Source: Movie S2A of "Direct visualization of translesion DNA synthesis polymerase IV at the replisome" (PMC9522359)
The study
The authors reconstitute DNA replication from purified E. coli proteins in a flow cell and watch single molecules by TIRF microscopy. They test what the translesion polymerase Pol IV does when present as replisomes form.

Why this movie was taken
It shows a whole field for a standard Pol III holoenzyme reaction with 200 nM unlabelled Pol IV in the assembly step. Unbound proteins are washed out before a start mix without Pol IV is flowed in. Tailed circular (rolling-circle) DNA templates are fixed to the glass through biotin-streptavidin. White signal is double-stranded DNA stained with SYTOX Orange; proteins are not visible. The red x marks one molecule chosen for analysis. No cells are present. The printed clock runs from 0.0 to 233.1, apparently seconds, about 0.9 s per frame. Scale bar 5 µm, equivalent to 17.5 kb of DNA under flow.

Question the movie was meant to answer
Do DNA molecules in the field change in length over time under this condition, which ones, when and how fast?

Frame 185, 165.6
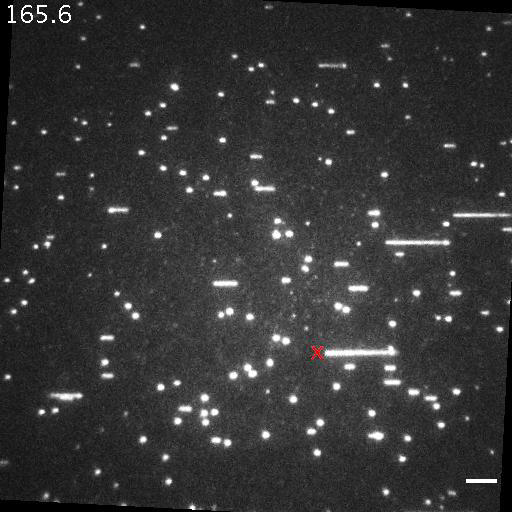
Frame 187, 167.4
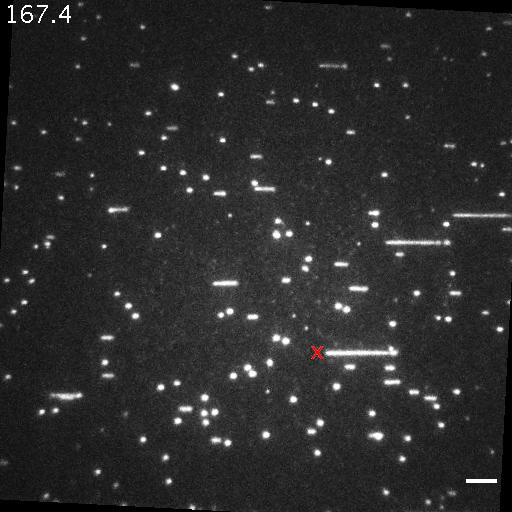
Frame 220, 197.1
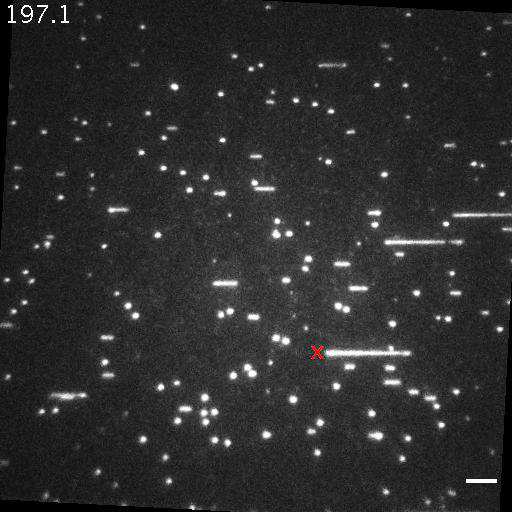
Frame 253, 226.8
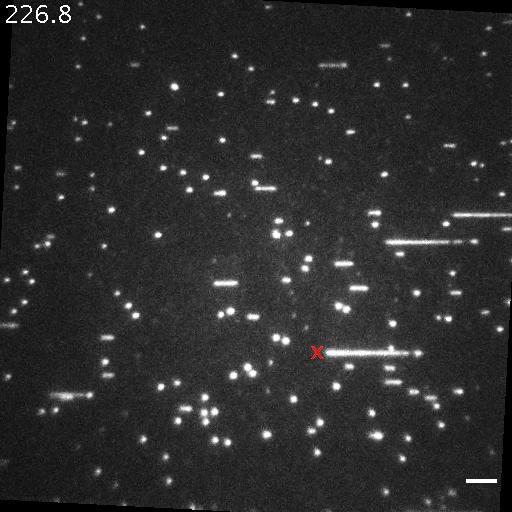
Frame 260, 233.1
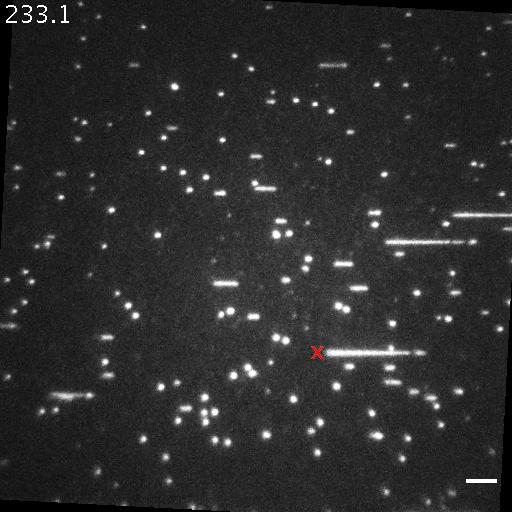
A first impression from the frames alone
A dim gap opens behind the marked tip in one frame step and then travels downstream with the tip. Seen: the product is continuous until about 204.3 s. Its tip then jumps nearly 4 kb within one 0.9 s step, leaving a dim stretch between the body and a bright distal segment. The body's end and the tip later move downstream together, so the gap persists. Known: SYTOX Orange stains single strand poorly, and the lagging strand is made discontinuously. Inference: about 4 kb/s is too fast for a fork, so an unfilled lagging-strand stretch may have been held in a loop or coil and released at once. Okazaki fragment completion would then keep pace a little behind the fork. This would suggest stored loop release rather than gradual uncoupling.

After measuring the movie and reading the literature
Sudden slack release widens gap behind replication fork
On one growing DNA molecule the template at the tip jumped downstream in a single frame and widened an unstained gap that was already there, with only about a third of the new stain that fresh DNA would give, which suggests stored DNA came free, but this was seen once and what held the DNA is untested.

Two limits first. The event was seen once: of eight candidate tip jumps inspected, only this one widens a gap, and none of three independent scorable movies repeats it. The decisive test, labelled SSB in the gap, cannot be run on these data.

Rolling-circle replication makes a duplex tail with the circular template as a bright bead at its downstream end. SYTOX Orange stains duplex well and single strand poorly, so a dark stretch behind the bead plausibly marks uncopied lagging-strand template. That is inference.

The jump itself is real. Between frames 228 and 229 the bead moves 7.0 px, about 4 kb in duplex terms, and settles 5.2 px ahead; no other centroid step in frames 199-260 exceeds 2 px. Registration moves by at most 0.02 px, and six other molecules change by 0 to 1.7 px in that step, within their usual frame-to-frame scatter.

'Continuous until 204.3 s' is wrong. A narrow valley is present from about frame 195-198, so one of the reader's refuting conditions is partly met. The jump deepens it, from ratio 0.59 to 0.25, and widens it from roughly 1.8 to 4 px, though the widths depend on the assumed blur and were unstable at a narrower one.

Stain rises 1.9%, about a third of that expected for new duplex, while the same measure detects synthesis at frames 240-250. The gain is not zero, its upper bound is about 70% of expected, and 14% of body pixels are saturated. The fork paused on both sides of the jump. Later the body end advances several kilobases, stain rises, and the gap narrows and reopens farther on, as expected for fragment completion.

What held the slack is unknown. A replisome-held loop fits; so does a snag, since another molecule jumps at frame 78 without any gap. Tip jitter and body-shift measurements do not decide.

Evidence against a general loop-release rule: gaps open gradually in molecule y=242; the same molecule's second jump brought 5.7% more stain and no ratio change, and the sm05 jump brought 11.6% more stain and a shallower valley. Dim gaps also occur without Pol IV, so they are not a Pol IV effect.

The paper plots this molecule (Fig. 2 iv) but I found no mention of gap or jump. Its edge tracking would probably score the step as synthesis. Sudden lengthening on loop release is known in phage systems, and dark single strand in rolling-circle products is known. This is one ambiguous new case of a known kind, useful mainly as a caution for burst-rate analysis.

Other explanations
1) Surface or self-snag letting go (about 30%). For: molecule y=283 in the same field jumps about 7 px at frame 78, losing a bright compact tip, with no gap; tip-edge jitter before the jump is lower than after (0.60 vs 0.98 px). Against: the same molecule's jitter while growing earlier was 0.50 px (frames 60-125), so 0.60 is not unusually low; cross-correlation found no body shift (best at 0), but that texture may be static and the local-window fits disagreed (+0.2, -0.4, +0.4, -2.3 px), so this does not decide. The static-spot value (0.10 px) is a centroid, not an edge, so it is not a like-for-like comparison.
2) Synthesis or gradual uncoupling explaining all or most of the step (about 15%). Against: step speed, pause on both sides, low stain gain. For: stain gain not zero, upper bound about 70% of expected, saturation; gaps open gradually elsewhere in the field.
3) Nick or break leaving a flexible stretch (about 8%). Not testable here.
4) Drift, flow pulse, display change, splice (below 2%); brightness changes are at frames 171-187.
5) Overlap with the neighbouring fixed spot near x=390 (below 2%): the gap is at x=400-404 and moves.

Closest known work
Nearest opened: PMC8085672 (review, keyword passages): T7 flow-stretching work on trombone loops and their timely release, and sudden extension increase on priming-loop release in T4 tweezers. Same: abrupt lengthening without matching synthesis. Differs: phage replisomes, no stained gap seen. The primary papers were not opened.
PMC4041431 (opened, keyword passages): E. coli rolling-circle TIRF; single-stranded product does not bind the intercalating dye. Same: dark single strand. Differs: 100-mer circle, no jumps in the passages read.
PMC9522359 (source, opened): same molecule, no comment found.
PMC5548433, recalled as a likely related paper, was not available, so I could not check the authors' earlier replisome paper (their ref. 23).
Left as new: one directly imaged one-step widening of a dim gap in an E. coli rolling-circle product.

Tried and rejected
First kymograph at the wrong row. Jitter correlation between molecules gave no usable signal even for molecules known to be free. Local body-shift fits inconsistent. Jump scan also flagged sm01 rows 215 (frame 302), 235 (142), 293 (140 and 219) and 348 (108); 293 at 140 is a threshold artefact, 235 and 348 look like brightness change or ordinary growth, 215 is small, 293 at 219 is a possible jump without clear gap widening (0.88 to 0.79, +9.0% window stain). Molecule y=186's jumps are threshold flicker. sm09 not scored.

